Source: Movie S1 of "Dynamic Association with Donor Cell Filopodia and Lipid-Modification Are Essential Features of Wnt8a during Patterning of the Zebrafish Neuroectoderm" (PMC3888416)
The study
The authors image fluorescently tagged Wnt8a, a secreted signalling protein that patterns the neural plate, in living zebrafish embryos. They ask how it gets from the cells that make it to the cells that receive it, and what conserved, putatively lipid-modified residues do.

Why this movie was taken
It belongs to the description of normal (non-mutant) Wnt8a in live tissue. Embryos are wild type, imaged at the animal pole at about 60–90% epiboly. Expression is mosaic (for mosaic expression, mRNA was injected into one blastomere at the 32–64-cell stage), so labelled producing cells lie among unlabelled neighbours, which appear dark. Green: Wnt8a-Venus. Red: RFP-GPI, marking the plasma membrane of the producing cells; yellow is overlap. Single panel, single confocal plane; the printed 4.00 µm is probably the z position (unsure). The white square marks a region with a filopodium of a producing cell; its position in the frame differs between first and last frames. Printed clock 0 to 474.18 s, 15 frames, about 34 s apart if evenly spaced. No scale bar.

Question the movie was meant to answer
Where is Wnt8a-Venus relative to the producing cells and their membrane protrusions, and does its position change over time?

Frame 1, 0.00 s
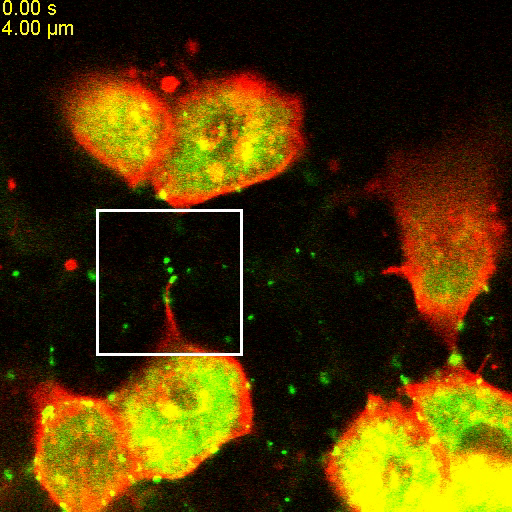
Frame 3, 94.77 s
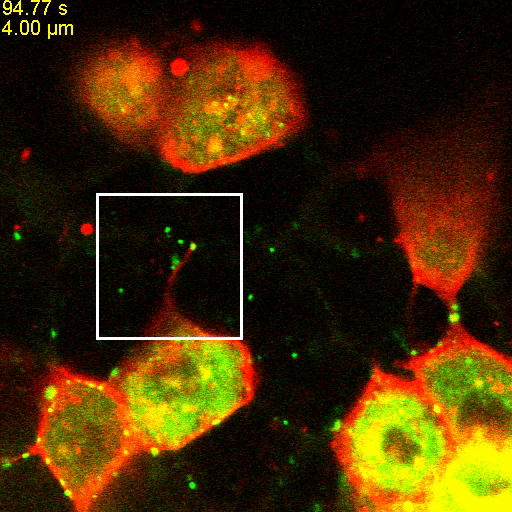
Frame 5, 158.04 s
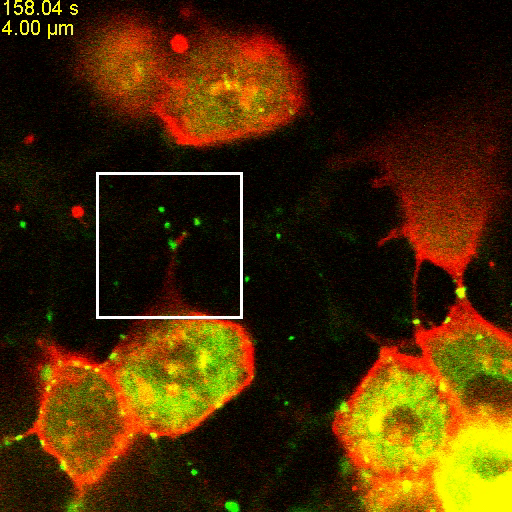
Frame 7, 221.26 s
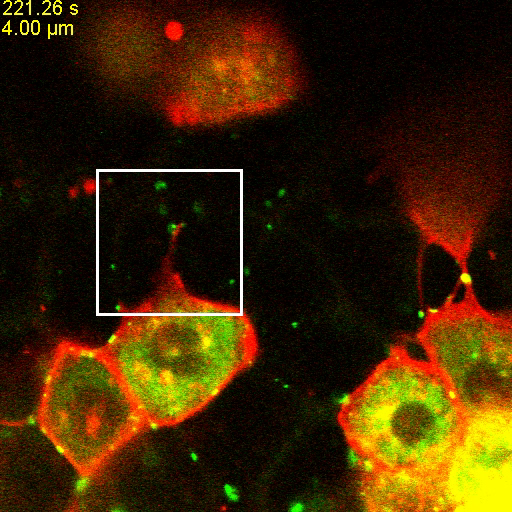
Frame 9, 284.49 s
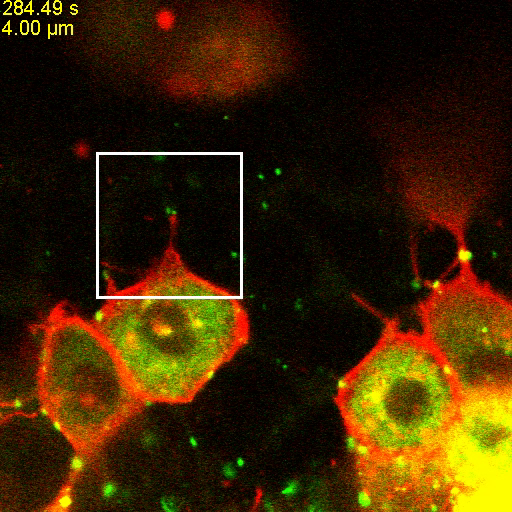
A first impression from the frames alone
Wnt8a clusters on two producer-producer necks may mark post-mitotic intercellular bridges. Seen: two labelled pairs are joined by a tapering RFP-GPI neck, and each neck carries one of the largest Wnt8a-Venus clusters in the field. The right cluster is present from the start and lengthens along the neck late on. The lower-left cluster is clear from about frame 6 and sits at the cell's tapered end, with a second cluster farther along the neck by frames 13-15. Established: injected clones contain sister cells, intercellular bridges have been described in zebrafish gastrulae, and secretory traffic can be directed to the midbody. Inference: these may be division remnants that trap secretory cargo. They would then differ from signalling filopodia and should not be counted as cytonemes. The notes treated them only as stable contacts.

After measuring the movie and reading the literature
Wnt8a clumps at necks between labelled cells
In one zebrafish embryo film, two pairs of cells making the signal protein Wnt8a are joined by a thin neck with a large Wnt8a clump on it; at one neck the clump merges with another and several thin strands run alongside, which suggests touching cell protrusions, but a leftover of cell division cannot be ruled out for either.

Whether these necks are division remnants cannot be tested in this movie: it has no lineage, midbody or tubulin marker, continuity test or second film. What can be checked is the structure.

Two of two tapering necks between Wnt8a producers, in one embryo, carry a large Wnt8a-Venus cluster. On the right it is the strongest membrane-positive spot in 11 of frames 1-12, several times the median, and it dims as focus shifts. At the lower left it ranks first to fourth in 10 of 10 frames, with a second cluster on the partner's tip from frame 8. The neck zones are under 2% or about 2% of the producer outline, so chance alone is unlikely on the right, though the necks were picked after looking. Large clusters are not special to necks: a comparable one sits on a producer's outer edge in frames 1-4, and smaller ones at broad producer contacts. The late lengthening is real in outline but confounded by focus, and its maximum is two spots.

On the right, the connection looks like several protrusions rather than one tube. A second filament runs parallel, another strand joins the cluster to the lower cell with a gap beside it, and a free-looking process diverges at the end. A neighbouring spot closes on the cluster and is merged by frame 4; later it resolves as two, one and two again. Nearby plain filopodia carry Wnt8a spots too. I infer a filopodial or retraction-fibre contact collecting ordinary Wnt8a clusters, at about 60%.

Several measurements go against that. The cluster holds the constriction, red is raised there in 8 of 15 frames, and z drift could mimic splitting. At the lower-left neck the cluster is one peak in 10 of 10 frames, with raised red in 7 of 10; a compact midbody-like body fits that at least as well, so I put the contact reading there at only about 40%.

Zebrafish sister-cell bridges are known, but they average 215 um, while these necks are shorter than a cell. A review warns that shape alone does not separate bridges from cytonemes. The source paper reports and counts Wnt8a clusters on producer membranes and filopodia but, in what I read, does not mention these necks, and its printed crop leaves them out. Later work shows Wnt8a-Ror2 clusters on membranes, cytonemes and target contacts. What remains new is small: known clusters at two producer-producer necks, cause untested.

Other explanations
A. Post-mitotic bridge or midbody trapping Wnt8a: about 20% right, 35% lower-left. Tests needed (lineage, midbody/tubulin marker, continuity) cannot be run. For: sister bridges exist in zebrafish epiblast, in about one of five cells, mostly formed at blastula stages; compact single peak and raised red at the lower-left; cluster at the constriction on the right. Against: described bridges average 215 um and are long thin tethers, these necks are shorter than a cell diameter; right connection has several strands and changing spots; lower-left has a cluster at each tip. A short bridge among filopodia would look similar.

B. Chance placement: about 10% right, 20% lower-left. For: clusters dot producer membranes and a comparable one lies off-neck; two necks only, picked after looking. Against: neck zones are 1.2-2.0% of the outline yet hold top-four spots in most frames. Frames are not independent, so this is no formal test.

C. Optical artefact: under 5%. Against: green-bright, red-dim puncta, no repeated frames. Saturation and focus drift do limit size and brightness readings.

D. Ligand-receptor cluster (Frizzled or Ror2) at a homotypic contact: compatible with the best reading. Wnt8a clusters with Fzd9b and Ror2; no receptor is imaged here.

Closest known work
PMC3888416 (source, opened): nearest. Same Wnt8a clusters on producer membrane and filopodia; it does not single out producer-producer necks. What is left as new: a large cluster at 2 of 2 such necks in one movie.
PMC3102083 (opened): sister-cell intercellular bridges in zebrafish gastrula, persistent midbodies, mean 215 um, carry membrane proteins; signalling only suggested, no Wnt imaged.
PMC6086664 (opened in passages): Wnt8a-Ror2 clusters on producer membrane, cytonemes and contacts with receiving cells; not producer-producer necks. It cites Stanganello 2015, which I did not open.
PMC6997949 (opened in passages): review; bridges, nanotubes and cytonemes are hard to tell apart by shape, mode of formation is the key criterion.
PMC8034978 (opened in passages): cytokinetic bridges in the zebrafish surface layer, with Rab25 next to the midbody; no Wnt in the passages read.
Searches for Wnt at midbodies or bridges gave no match in titles and abstracts.

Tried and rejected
Bleed-through as the cause of yellow: rejected. Steady late lengthening as a biological trend: not accepted, since frame 8 is longer, maxima are two spots and focus is drifting. Clusters unique to necks: rejected. Pure chance at the right neck: weakened by the outline-share check, which was made after the necks had been picked. Right connection as a lone single tube: rejected, but a bridge among the strands is not. Splitting as general evidence against a midbody: not found at the lower-left neck, 0 of 10 frames. Red enrichment as evidence for a bulge: seen in only 8 of 15 and 7 of 10 frames and not specific. Dating the necks to a division: impossible; the right neck is present at frame 1, the lower-left comes into view at the frame edge, and no division of either pair was seen. Micrometre scale: not measured, no scale bar.

